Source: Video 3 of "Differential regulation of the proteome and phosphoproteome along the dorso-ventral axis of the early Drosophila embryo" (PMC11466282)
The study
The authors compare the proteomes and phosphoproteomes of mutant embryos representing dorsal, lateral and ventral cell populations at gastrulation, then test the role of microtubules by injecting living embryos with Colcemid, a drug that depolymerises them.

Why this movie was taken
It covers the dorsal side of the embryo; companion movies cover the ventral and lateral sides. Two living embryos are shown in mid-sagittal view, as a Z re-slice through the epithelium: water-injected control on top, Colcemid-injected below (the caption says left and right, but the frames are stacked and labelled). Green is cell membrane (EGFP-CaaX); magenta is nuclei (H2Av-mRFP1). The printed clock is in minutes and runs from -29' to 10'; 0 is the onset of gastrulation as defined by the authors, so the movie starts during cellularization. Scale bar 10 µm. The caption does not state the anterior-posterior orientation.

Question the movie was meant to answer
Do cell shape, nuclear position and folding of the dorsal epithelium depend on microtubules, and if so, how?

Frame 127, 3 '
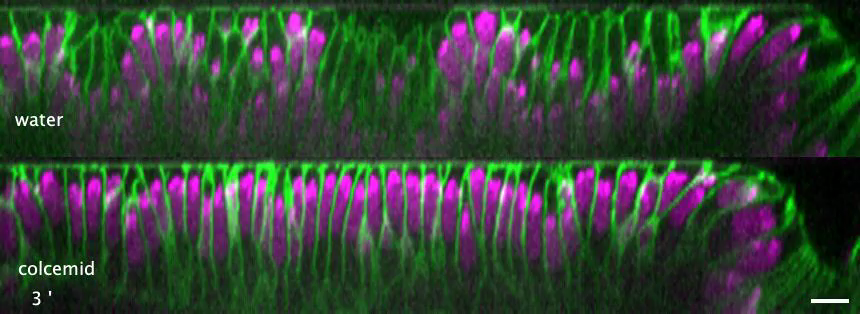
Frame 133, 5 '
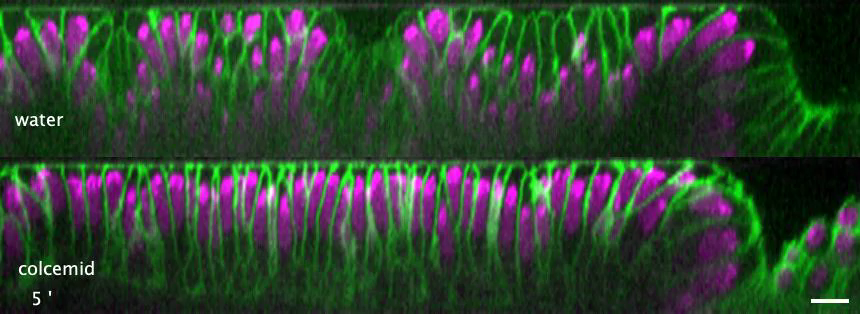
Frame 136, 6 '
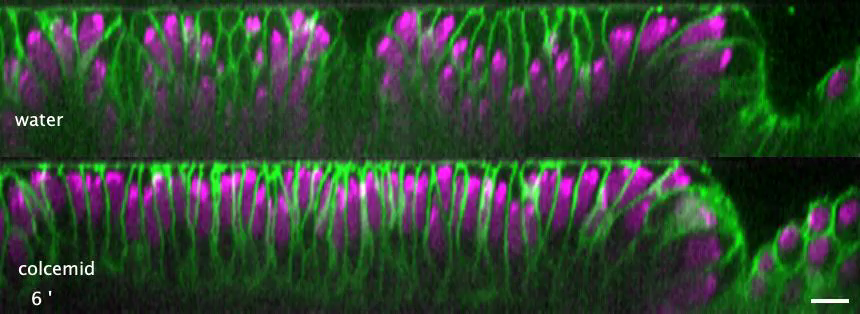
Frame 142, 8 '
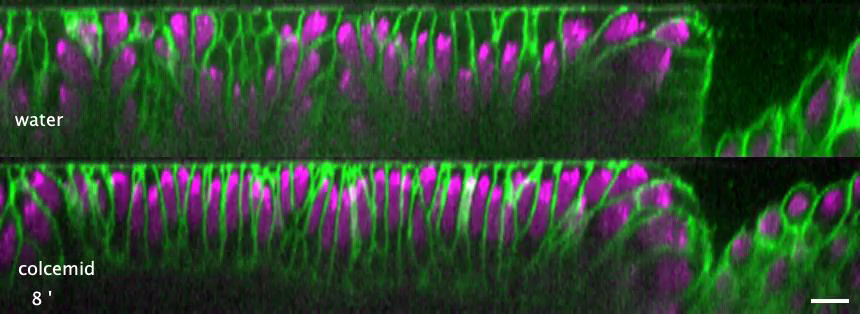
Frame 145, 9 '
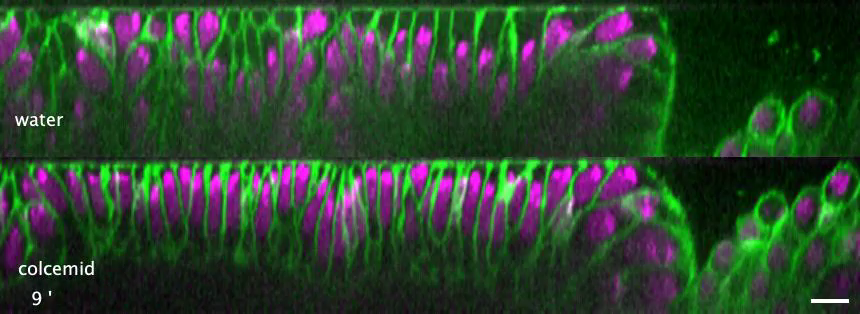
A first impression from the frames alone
Nuclei that sank in the non-folding posterior territory partly return toward the apical surface. Seen: these nuclei lie roughly 15-25 µm below the surface around 1-3'. As the territory is carried anteriorly, the nuclear row climbs, and by 8-10' many apical nuclear ends appear only about 8-14 µm deep. The depth forms a ramp, shallow beside the fold crest and deeper toward the shoulder. Notes 10-12 say only that this group travels without buckling. Inference: basal nuclear descent may be reversible and kept only where a fold forms, so it would be a transient state rather than a commitment to fold. Alternatives are passive lifting as cells shorten or crowd, or new cells entering the slice as tissue moves.

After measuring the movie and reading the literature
Sunken dorsal nuclei rise again after gastrulation starts
On the back of one control fly embryo, all nine sunken nuclei that could be followed next to a tissue fold climbed back towards the surface by 3-12 µm in the ten minutes after gastrulation began, for a reason the movie cannot settle.

What cannot be settled comes first. The height of the control cells cannot be measured, no microtubules are imaged, and there is one dorsal control embryo. The rise below is seen; its cause is inferred.

Just before gastrulation, nuclei along the dorsal side of the water-injected embryo leave the apical surface and sink. Some of these cells fold; a stretch between the mid-dorsal fold and the posterior shoulder does not. In and beside that stretch, 9 of 9 nuclei that could be followed came back up, by 3-12 µm. Four followed throughout averaged 15.6 µm deep at 2', 15.4 at 4' and 6.8 at 10'. A profile needing no hand picking shows the whole nuclear band rising, its centroid from 21.5 to 13.6 µm. Around -9' most tips were about 8-13 µm deep, so these nuclei sank and returned. The surface does not drift. Some faint nuclei were lost, so the nine are survivors.

The Colcemid embryo is informative but mixed. Of three deep nuclei tracked there, one rose from 14.2 to 5.3 µm at the usual control rate; two barely moved. The Colcemid sheet thins, from about 37 to 27-30 µm between 5' and 10'. That is too little: the fast nucleus went from 0.31 to 0.17 of local sheet height, and control nuclei would need a fall to 0.44 of height. Thinning therefore probably contributes, and nuclei probably also shift apically within their cells, by recoil or by squeezing. A microtubule-driven return is not excluded, because two of three deep nuclei were slow under the drug and some stable perinuclear microtubules survive it.

The first reader was right that descent can be reversed here. The proposal that depth is kept only where a fold forms is untested, since nuclei inside the fold are too dim; the one flank nucleus tracked rose fastest.

The paper describes the descent and its need for microtubules. Fig. 7K stops at t0 with a slight dip, and the Fig. 7I stills stop at +5'. The nearest paper opened says cells spanning the dorsal folds later flatten into the amnioserosa; a nuclear return at this stage is what remains new, subject to older papers I could not open. I rate it a modest new case of a known flattening process. Three-dimensional tracking with measured cell height in several control embryos would decide it.

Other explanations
(1) Thinning alone, nuclei keeping their fraction of cell height: about 0.2. For: Colcemid sheet thins. Against: p changes fraction, and the thinning seen is too small. Decisive test, water cell height, tried and failed.

(2) Active microtubule-driven return: about 0.2. For: 2 of 3 deep Colcemid nuclei rise slowly; some microtubules survive the drug. Against: p rises at the water rate. Needs drug added at 2-3'; cannot be run here.

(3) Ascent before mitosis: about 0.07. For: lateral cells divide in Video 2. Against: tracked nuclei remain elongated, with no mitotic figures to 10'.

(4) Other cells replacing these in the slice, or mistaken identity: about 0.03 for the rise as a whole. For: some deep nuclei vanish, and there is no 3D data. Against: largely smooth minute-by-minute paths and the unpicked profile.

(5) Surface drift or depth attenuation: negligible. The surface rows stay put and crest nuclei stay shallow.

First reader's clause that depth is kept only where a fold forms: untested, because fold-interior nuclei are too dim. One nucleus on the fold flank (v, 1 of 1) rose fastest, which speaks against a sharp boundary.

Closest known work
Nearest, opened: PMC11234378. It states that cells spanning the dorsal folds then reorganise into the amnioserosa, whose tall columnar cells rotate and flatten (citing Pope and Harris 2008). Same: probably the same dorsal cells (inferred from position) and flattening. Left as new: the passages read give no nuclear sinking followed by a rise at 0-10'. It calls the shape change microtubule-based, which fits poorly with a microtubule-independent return.

PMC3817131 (opened): amnioserosa flattening at gastrulation; junctions, not nuclear depth.

PMC11450824 (opened) and PMC12697561 (opened): microtubule-dependent nuclear dispersion in the germband, mainly to deeper planes though 11450824 also shows some apical movement; different tissue, no round trip in the passages read.

PMC4846315 (opened): dorsal cells stretch around the circumference and compensate by shortening along the anterior-posterior axis, not by losing height. This is against early thinning, though at an earlier stage.

Not opened: Pope and Harris 2008, Takeda 2018, Wang 2012; any of them may show the return.

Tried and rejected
Water cell height: no stable basal edge (14-24 µm, shallow slopes). The same measure finds an edge in Colcemid from about 5' but not before (20-38 µm). My first reading, that thinning is the main cause, used a fixed Colcemid region with ratio about 0.65; following the tissue gives 0.73-0.82, so it was withdrawn. Nuclear length by threshold was too noisy. Colcemid crowding count inconclusive, 26-32 peaks. Fold-interior nuclei too dim to track. Video 2 rejected as a control because of mitoses.

